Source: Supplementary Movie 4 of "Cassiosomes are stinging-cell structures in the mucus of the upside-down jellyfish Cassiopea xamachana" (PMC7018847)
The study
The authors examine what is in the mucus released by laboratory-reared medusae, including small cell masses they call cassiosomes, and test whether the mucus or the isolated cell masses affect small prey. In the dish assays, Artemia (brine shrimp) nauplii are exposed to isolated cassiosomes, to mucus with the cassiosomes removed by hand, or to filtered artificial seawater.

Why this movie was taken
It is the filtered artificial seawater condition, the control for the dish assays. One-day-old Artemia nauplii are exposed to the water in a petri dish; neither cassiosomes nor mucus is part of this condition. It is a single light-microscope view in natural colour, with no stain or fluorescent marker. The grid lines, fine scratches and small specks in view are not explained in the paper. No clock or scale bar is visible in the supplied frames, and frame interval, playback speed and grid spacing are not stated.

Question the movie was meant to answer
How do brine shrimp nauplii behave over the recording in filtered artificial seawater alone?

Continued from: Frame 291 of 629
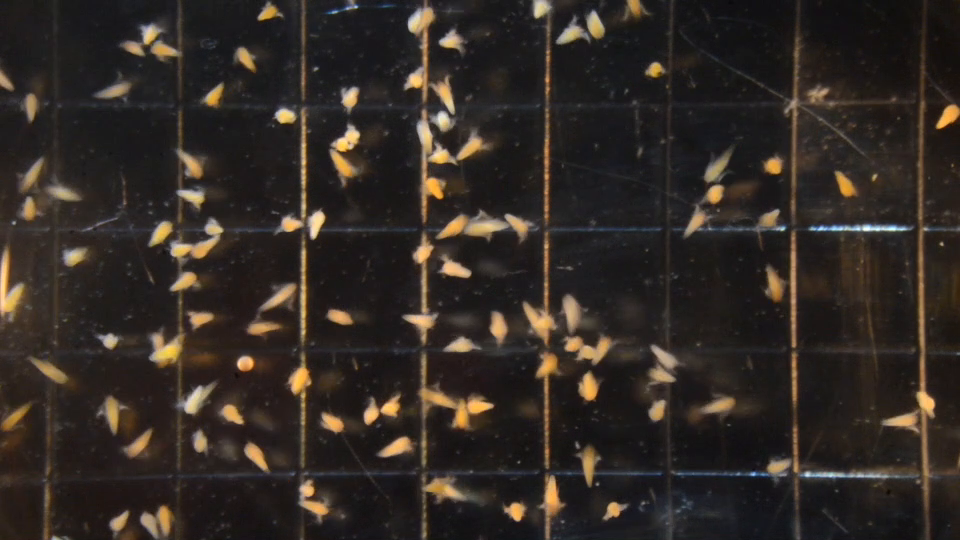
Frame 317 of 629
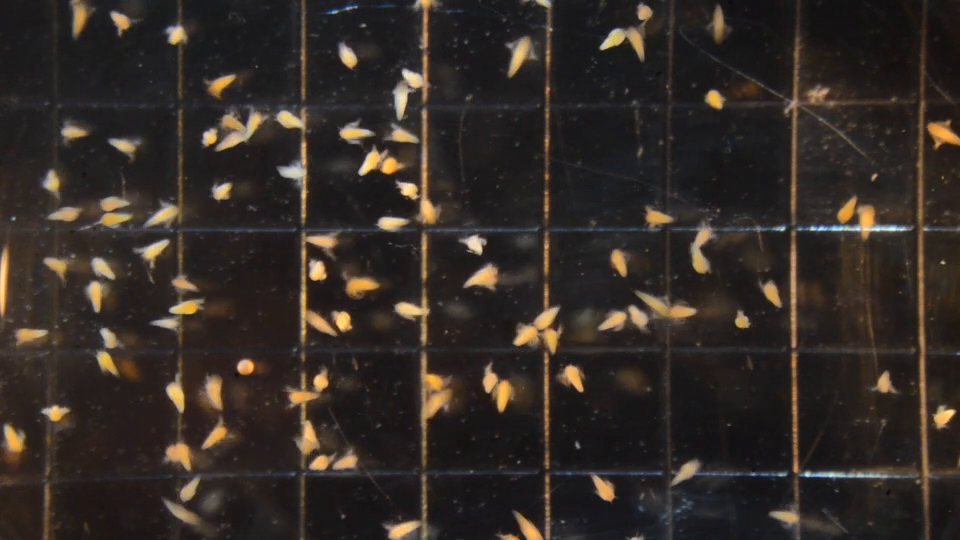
The nauplii are now swimming freely in undisturbed filtered seawater, giving the clean control baseline that delivery had obscured. With the pipette gone, nearly every larva changes place or heading within a few frames, and a typical one ends up more than its own length away after ten. Neighbours leave in different directions, and knots of larvae form, loosen and re-form elsewhere, so these look like crossing paths rather than adhesion. Bodies alternate between long tapers and compact shapes with splayed antennae, which fits larvae turning in three dimensions as they row, though single strokes aren't timed here.

The smooth round body, possibly a cyst, stays almost fixed while larvae pass around it. It drifted when the pipette stirred the water, so its rest now suggests there is little current where it lies, although it may be sitting on the bottom. The differing larval courses argue for self-propulsion in any case.

The number in view is nearly unchanged, and none visibly stops or sinks. Transfer therefore hasn't obviously impaired muscle or nerve so far.

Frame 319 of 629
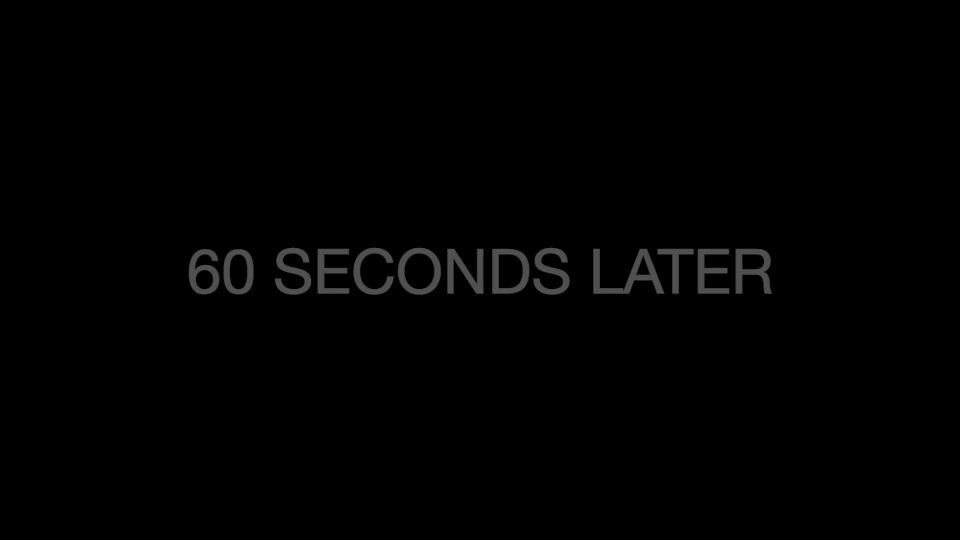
The nauplii are out of sight here: a title card reading "60 seconds later" replaces the dish, so the movie skips about a minute of their behaviour, presumably counted from the last view. Nothing can be said about swimming during that gap, and the larvae's disappearance is an edit rather than a loss of animals.

The skipped minute still makes the next view a useful test. From other work, nauplii beat their antennae several times a second, so a minute holds hundreds of strokes, and any leftover pipette flow should have died away. Larvae still travelling on separate courses afterwards would show that muscle and nerve kept working in filtered seawater alone. Widespread stillness would instead point to handling, confinement or the water itself.

Individual larvae can't be followed across the cut, so the comparison must rest on the activity of the group. A changed count could simply reflect swimming in or out of view.

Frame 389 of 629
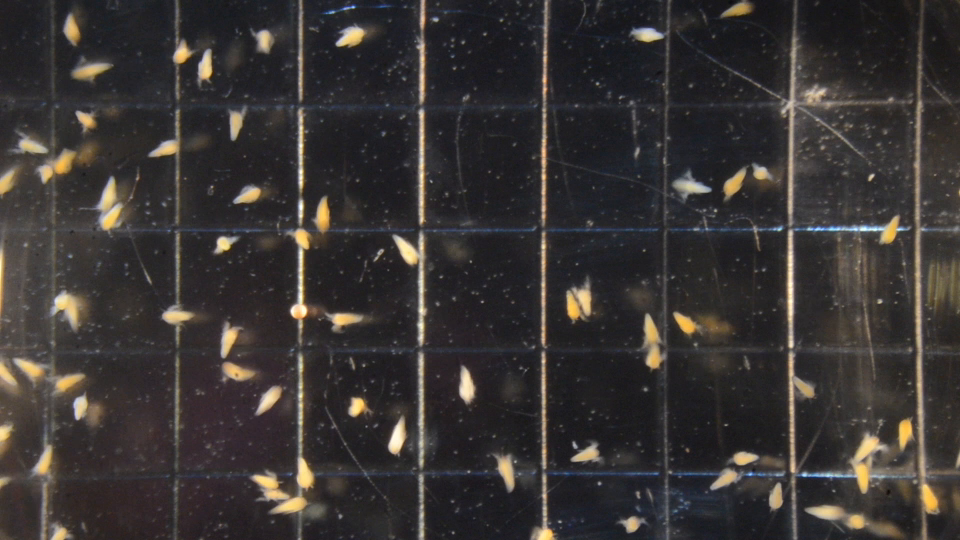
About a minute on, the nauplii are intact and spread widely through the filtered seawater, but this single view can't show whether they are still rowing. Between sixty and seventy are visible, with headings that differ between neighbours, so no shared current aligns them. Many hold pale antennae splayed from the broader end, and a few of these fringes look softer than the body, possibly limbs caught in mid-beat. A motionless larva could hold the same posture, so only displacement in the coming frames will settle it.

The larvae are fewer than after delivery, thinner in the middle of the view and denser near one lower corner. Swimming past the edges probably explains the drop, and nothing suggests that bodies have broken up or clumped together. Nauplii are known to respond to light, which might contribute to the unevenness, but chance could too.

A smooth, round, limbless body, presumably the same possible cyst, now lies about two and a half larval lengths from where it rested before the gap. Something moved it during the skipped minute, perhaps slow water movement or a bump to the dish, so it wasn't stuck down.

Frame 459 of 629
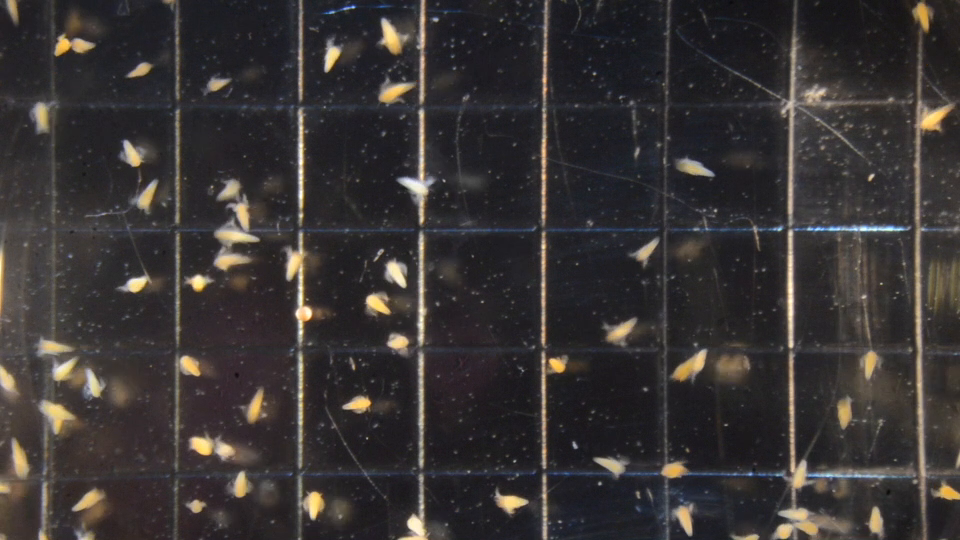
The nauplii are still rowing after the skipped minute, so muscle and nerve have kept working in filtered seawater alone. Across the field, larvae change both place and heading, with a typical one ending about a body length away after ten frames. Close groups form, loosen and are replaced by others, which fits crossing paths rather than sticking. Splayed antennae recur at many angles, as expected of larvae turning while they stroke.

A few larvae hardly travel. One stays within about half a body length of the same place for most of this stretch, yet it swings through many headings and spreads and folds its antennae. It is alive and turning on the spot, so little travel alone shouldn't be scored as immobility.

The smooth round body, possibly a cyst, creeps only about a third of its own width while larvae swim around it. That makes a current strong enough to carry the larvae unlikely, unless it is resting on the bottom. About sixty larvae are visible throughout, with no clear drop, and none is clearly immobilised, but individuals can't all be tracked.

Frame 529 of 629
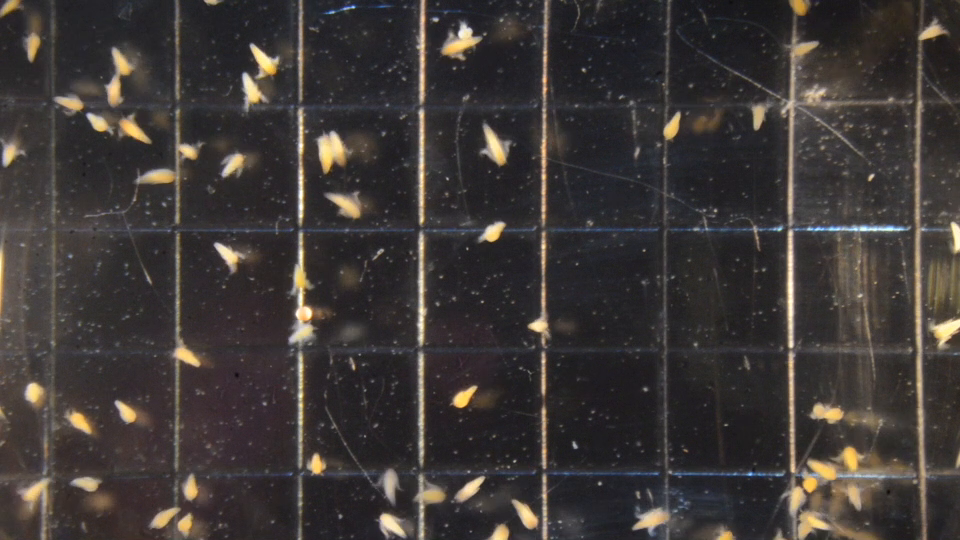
The nauplii go on rowing in filtered seawater with no sign of fading, so the control baseline is holding. Larvae still change place and heading, typically by about a body length within ten frames, with neighbours on unrelated courses. Two that meet almost end to end are no longer joined in the next view, as expected of larvae crossing in plain water. Splayed antennae recur throughout, and the count stays near sixty.

Larvae keep gathering near one lower corner of the view and along the opposite side, while the centre between them stays sparse. Bodies within the corner group rearrange constantly, as much as those elsewhere, so these are active animals rather than a heap of stopped ones. In other work, fresh nauplii hug the walls of their chamber and swim toward a new light only briefly (PMC9501151). A wall beyond the view or uneven lighting could therefore contribute, though chance could too.

The possible cyst has come to rest even with larvae close on either side, probably on the bottom, so its stillness is only weak evidence against a current.

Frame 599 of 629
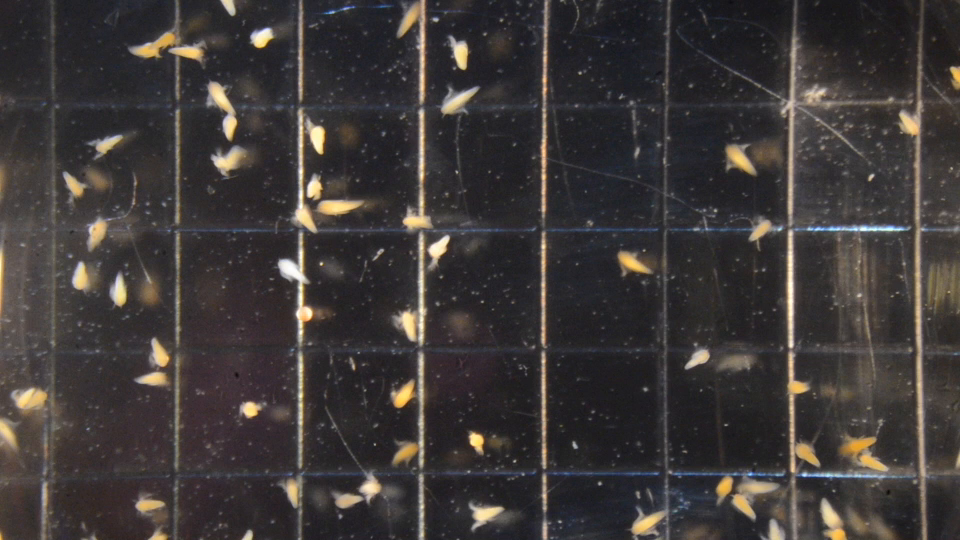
The nauplii are still rowing vigorously as the recording nears its end, so filtered seawater, transfer and confinement haven't visibly suppressed swimming. Larvae keep swapping places and headings at every step, with antennae splayed at many angles, and roughly the same number remains in view.

The gathering near the lower corner swells, spreads along the lower edge, then loosens by the last view. Its members can evidently leave, which argues against sticking or settling. Uneven light could still draw larvae there, but a temporary crowd could also arise by chance. Larvae also reach the branched fibre or mark and are replaced by others, so it doesn't appear to snare them.

Near the upper grid lines two larvae meet, overlap for a while and then part. One swims off, while the other keeps turning, spreads its antennae and moves slowly on by itself. Their separation rules out lasting adhesion, and the slow one is an active animal turning nearly on the spot rather than a tethered one. The motionless possible cyst remains limbless and shouldn't count as a stopped larva.

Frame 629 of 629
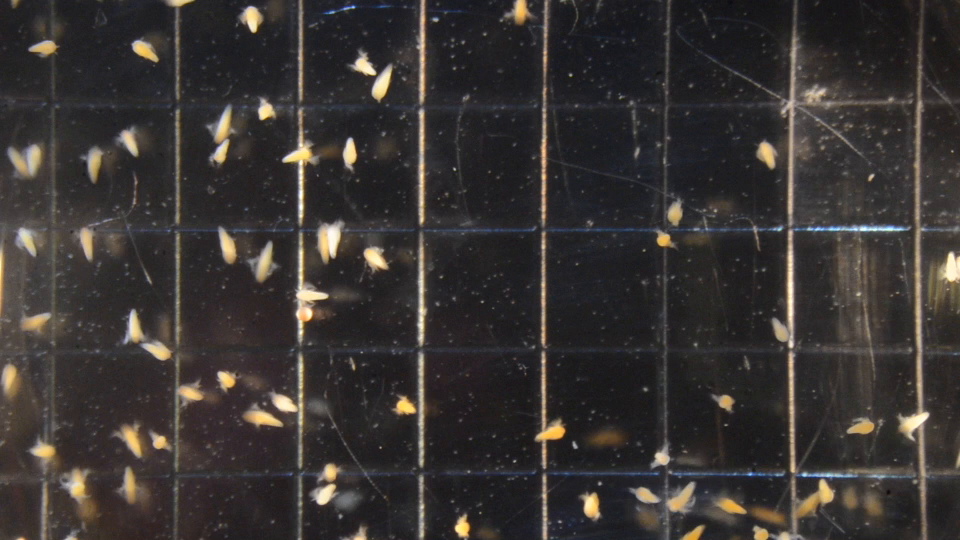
The nauplii are still rowing at the end of the recording, so filtered seawater alone leaves their swimming intact over the time shown. Larvae keep changing place and heading on unrelated courses with antennae splayed. About the same number remains in view, mostly on one side and along the lower edge. Uneven light or a nearby wall may bias where they swim, but those groups still rearrange.

One unusually pale larva near the possible cyst swims out about a body length, turns, and comes back past its start, covering some two body lengths in all. It crosses a yolk-tinted neighbour and separates from it again, so it is a free, active animal rather than a tethered one. It keeps its pale tone beside that neighbour, so its paleness is probably its own rather than local lighting, though a different depth can't be excluded. Another larva ends beside the cyst, which doesn't move.

None is clearly immobilised, so transfer and confinement are unlikely to explain a marked loss of swimming in similarly handled dishes over a similar time. This movie can't show what the mucus or cassiosomes do, or how long the larvae survive.

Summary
One-day-old Artemia nauplii are yolk-bearing larvae that, from other work, row with their large second antennae. At their size viscosity stops a body soon after its stroke, so continued travel in still water reports working nerve and muscle. Up to about frame 135 the dish shows no nauplius. A pipette then delivers larvae in pulses. The first larva appears at about 137 as a hanging drop touches the water, and further releases follow near 153, 175, 195, 233, 249 and 265. During these pulses the jet and the pipette's wake carry many larvae, so rowing shows only in part, as neighbours turn and separate (159–171). By frame 291 the pipette has gone and roughly a hundred nauplii are dispersed, and by 317 they travel on unrelated courses with antennae splayed. A title card at 319 skips 60 seconds. From 389 to 629 about sixty larvae are in view, still changing place and heading. A typical larva ends about one body length away after ten frames, and this hardly changes up to the end. A few turn nearly on the spot, but their antennae still move. Stroke rate can't be measured.

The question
In filtered artificial seawater alone, the nauplii keep swimming until the recording ends, with no visible fading after the skipped minute and none clearly immobilised. The movie answers this clearly for the group, over a span of more than a minute. Frames 291–317 give the baseline in calm water, and 389–629 show activity after the skipped minute. Frames 137–273 are weaker evidence because pipette flow mixes with rowing. The companion movies show that a loss of movement would have been seen: after six frames, larvae here have left about 70% of the area they covered, against under 10% after the same card in the cassiosome dish and roughly a fifth to a third in the mucus dish, where stuck material also counts. It answers only partly for individuals: larvae can't be followed across the cut or past the view's edges, and real speed can't be given without a frame interval and scale. Survival over longer times lies outside this movie.

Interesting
1. The nauplii are uneven after the gap (389–629): they gather on one side, near a lower corner and along the lower edge, leaving the centre sparse, yet the group keeps rearranging. In other work fresh nauplii hug walls and respond only briefly to a new light (PMC9501151), so a wall beyond the view or the lamp might contribute; chance is possible. I am fairly sure of the pattern, unsure of its cause. Moving the lamp and tracking larvae over the whole dish would test it.

2. Some nauplii look paler than their yolk-tinted neighbours. One stays pale from 599 to 629 even while crossing a yolk-tinted larva, so local lighting is unlikely to explain it. They may have used more yolk or moulted to the next stage, which could matter if stages differ in sensitivity to cassiosomes. My confidence is low, since depth also changes tone. Staging larvae under higher magnification and testing each stage separately would settle it.

3. A smooth, limbless round body, about half a larva's length across, drifts during the last pulses and rests by 291–317. After the skipped minute what is presumably the same body lies about two and a half larval lengths away, then barely moves. It is possibly an unhatched cyst carried over with the larvae, and could be miscounted as a stopped animal. Similar round bodies are in the mucus dish before any larvae are added, so they need not arrive with the nauplii. My confidence is moderate; collecting it and watching for hatching would test this.

